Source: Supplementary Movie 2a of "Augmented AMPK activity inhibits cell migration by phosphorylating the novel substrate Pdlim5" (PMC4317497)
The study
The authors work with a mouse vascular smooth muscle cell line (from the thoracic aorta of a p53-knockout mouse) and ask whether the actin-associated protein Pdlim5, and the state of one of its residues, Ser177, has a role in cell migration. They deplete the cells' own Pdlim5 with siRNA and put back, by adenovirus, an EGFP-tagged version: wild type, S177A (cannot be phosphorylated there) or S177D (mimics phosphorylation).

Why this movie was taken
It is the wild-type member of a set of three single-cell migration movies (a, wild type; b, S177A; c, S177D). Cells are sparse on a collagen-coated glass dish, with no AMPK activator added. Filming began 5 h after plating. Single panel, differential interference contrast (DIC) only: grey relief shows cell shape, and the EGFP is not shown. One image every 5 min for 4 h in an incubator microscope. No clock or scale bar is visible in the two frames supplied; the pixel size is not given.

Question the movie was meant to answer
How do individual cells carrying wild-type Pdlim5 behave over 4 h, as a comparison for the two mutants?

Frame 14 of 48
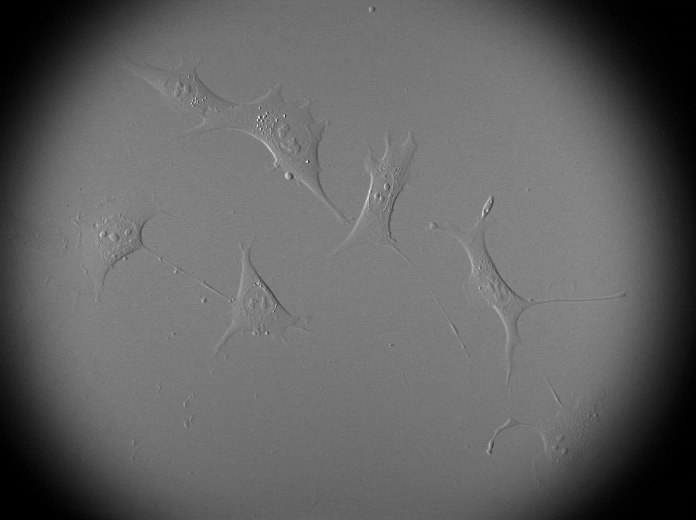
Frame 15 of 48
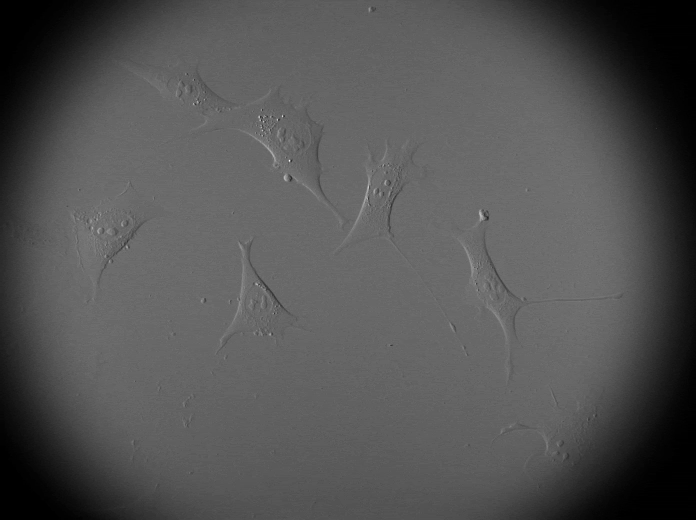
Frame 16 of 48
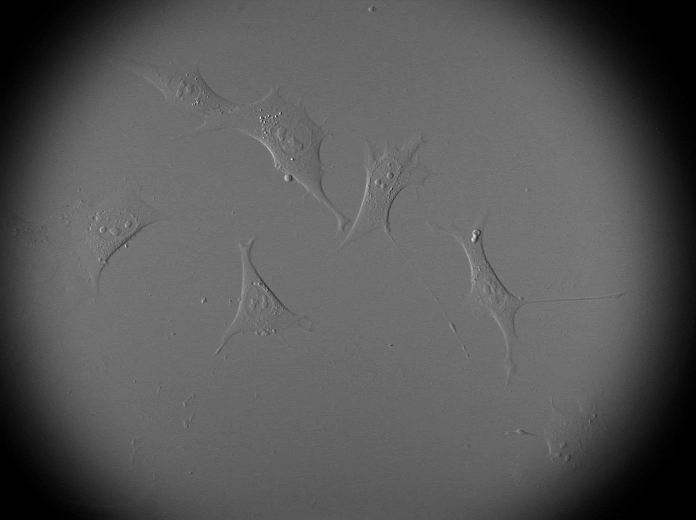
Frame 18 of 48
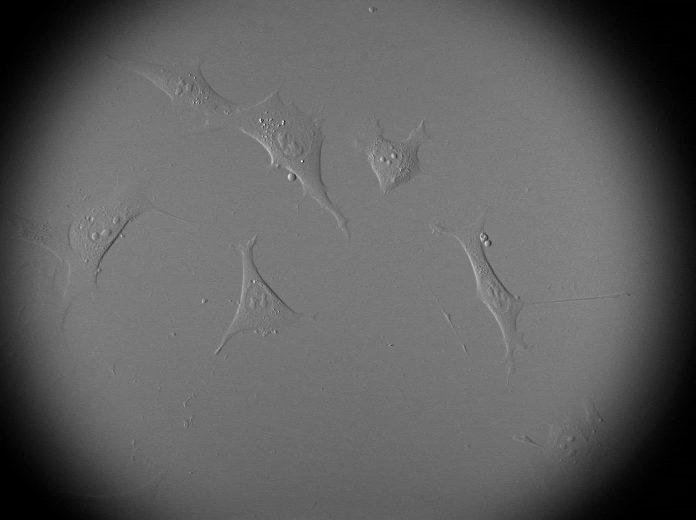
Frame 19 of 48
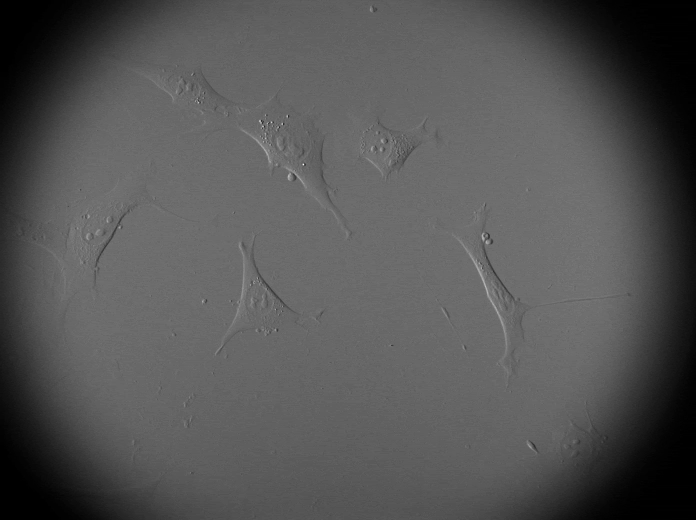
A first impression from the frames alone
A thread-thin tail refills with cytoplasm after losing its partner, and its end becomes a new protrusive site. Seen: in frames 12-13 the swollen end of the strand is free of the lower cell but hardly recoils. By frame 14 a continuous tapered process fills the gap down to about the same place. The tip then stays nearly fixed on the collagen until about frame 19, while a second lobe grows beside it from frame 17. The nucleus moves that way and the tip gains a little ground by frames 20-21. Established: retraction fibres are usually residues of the rear, and a tensed strand that loses its anchor should recoil. Inference: the swollen end probably kept or rebuilt its own collagen adhesion, so the old tail served as a track or polarity cue for reversal. The notes describe contraction into a short tail and, separately, a possible reversal, but do not link them.

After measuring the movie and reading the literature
A thin cell tail refills, but only briefly
After its thread-thin tail came free of a neighbouring cell, one migrating muscle cell pushed a small fan of cytoplasm back down that thread, used the thickened process for about an hour as one of its ends, then turned away and left it as a tail again; most other thin tails in these films were not reused.

What could not be tested comes first: adhesion at the tail tip, actin flow, the order of strand release and fan start, and whether fronts form at old tails more often than chance. The film is DIC at one image per 5 min, and this is one event.

The event itself is real. The focal cell is joined to a lower neighbour by a thread ending in a bulb. The bulb is free in frame 12, recoils about 17 px by frame 14, and then holds within about 3 px until frame 19. The field does not move. The thread thickens from the cell outward: a small fan stands at its base in frame 12, has advanced in frame 13, and meets the shrinking bulb by frame 14. Two width measures agree. The tip stays pointed while lobes open 10-45 px behind it, and the largest is on the flank. So the old tail is re-entered, but its end is not where protrusion starts. The nucleus turns toward the tail by frames 16-18.

The change of direction is undone. By frames 28-30 the process is a thread again, the nucleus has gone back, and after a second short fan in frames 34-36 the cell leaves trailing this same tail.

Most thin tails are not reused. In this movie the count is 1 of 4. The focal cell's own right tail parts at the cell end between frames 21 and 22 and leaves a remnant. The middle cell abandons its tail. A strand between the left pair loses its partner between frames 14 and 15 and is gone with no fan, which goes against partner loss as a sufficient trigger. In S177A one tail of three is clearly refilled and one is equivocal; measurement did not support that second one along its full length. In S177D the one tail followed withdraws. Altogether 2 clear and 1 equivocal of 8, scored by eye; this says nothing about Ser177.

The best reading is a lamellipodial fan re-entering a tail that was still held to the dish, during a short-lived polarity change. Supplementary Fig. 7 and Fig. 3 show paths and speeds, not tails, and the passages read do not mention this. The nearest opened paper shows lamellipodia running from the base along adherent filopodia; actin waves in neurites look much the same. What remains new is only the setting, a tail just freed from a neighbour. It is a modest new case of a known kind.

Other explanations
1. The tail tip acts as a polarity cue that directs the reversal (first reader), about 10%. For: the process lies along the old strand and the nucleus follows; one clear S177A case. Against: basal start, lobes behind the tip, two other anchored tails in this movie not reused (2 of 3 anchored tails), reversal soon undone.
2. Loss of the partner triggers the fan, about 10%. For: both fall between f11 and f12. Against: the only other neighbour-linked strand that lost its partner in this movie (left pair, lost between f14 and f15) was gone one frame later with no fan, so 1 of 2; the second fan at f34-36 had no release. Order cannot be resolved at 5 min.
3. The strand retracted and an unrelated protrusion grew on the same line, about 5%. Against: strand, bulb and fan lie on one line in f12-13 and the tip is not seen behind ~385. A full retraction and regrowth inside one 5-min gap (f13-14) is not strictly excluded.
4. Passive snap-back of the bulb alone fills the gap, about 5%. The bulb moves up ~17 px and merges, so it contributes, but the fan front moves the other way.
5. Drift, focus or illumination artefact: excluded for the event.

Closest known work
Nearest, opened in passages: PMC4167701: in spreading fibroblasts a lamellipodium advances from the base along an adherent filopodium shaft and overruns its integrin adhesion. Same: base-to-tip advance along a thin stuck process. Differs: new filopodia at the front, seconds to minutes, integrin label. What is left as new is only the setting: an old tail just freed from a neighbour, in a muscle-derived cell, later a tail again.
PMC5741660 (opened): growth-cone-like actin waves run from neurite base to tip; the tip retracts to meet the wave, with no net elongation. Very similar in form; neurons, actin labelled.
PMC8257581 (opened): cells on micropatterns reverse and prefer ground already covered, through deposited footprints; substrate memory over hours, not a persisting process.
PMC7380942 (opened): Rho/Rac waves reach the rear; ROCK inhibition gives multiple lamellipodia and unretracted tails. No reuse of a thread in the passages read.
PMC7407199 (opened): NCKAP1-null MEFs move with a thin pseudopod; no refilling in the passages read.
PMC7153896 (not opened; abstract): pole-to-pole repolarisation on microlanes. Mitotic retraction-fibre papers and contact-inhibition papers: not opened.

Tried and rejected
Drift and illumination as the cause: rejected. Static dot as an adhesion trace: rejected. Nuclear template track after f21: slipped, not used. Area counts for the S177A right arm: vary with brightness and compression, so only the images are relied on. S177A upper tail as a clear repeat: downgraded; base rows widen (5-12 px at f24 to 16-23 px at f26), far rows drop to 0-3 px in f26, are 10 px in f28 and 0-3 px again in f29. Partner loss as the trigger: the left pair goes against it. Dependence on Ser177 state: not testable from one field per genotype.

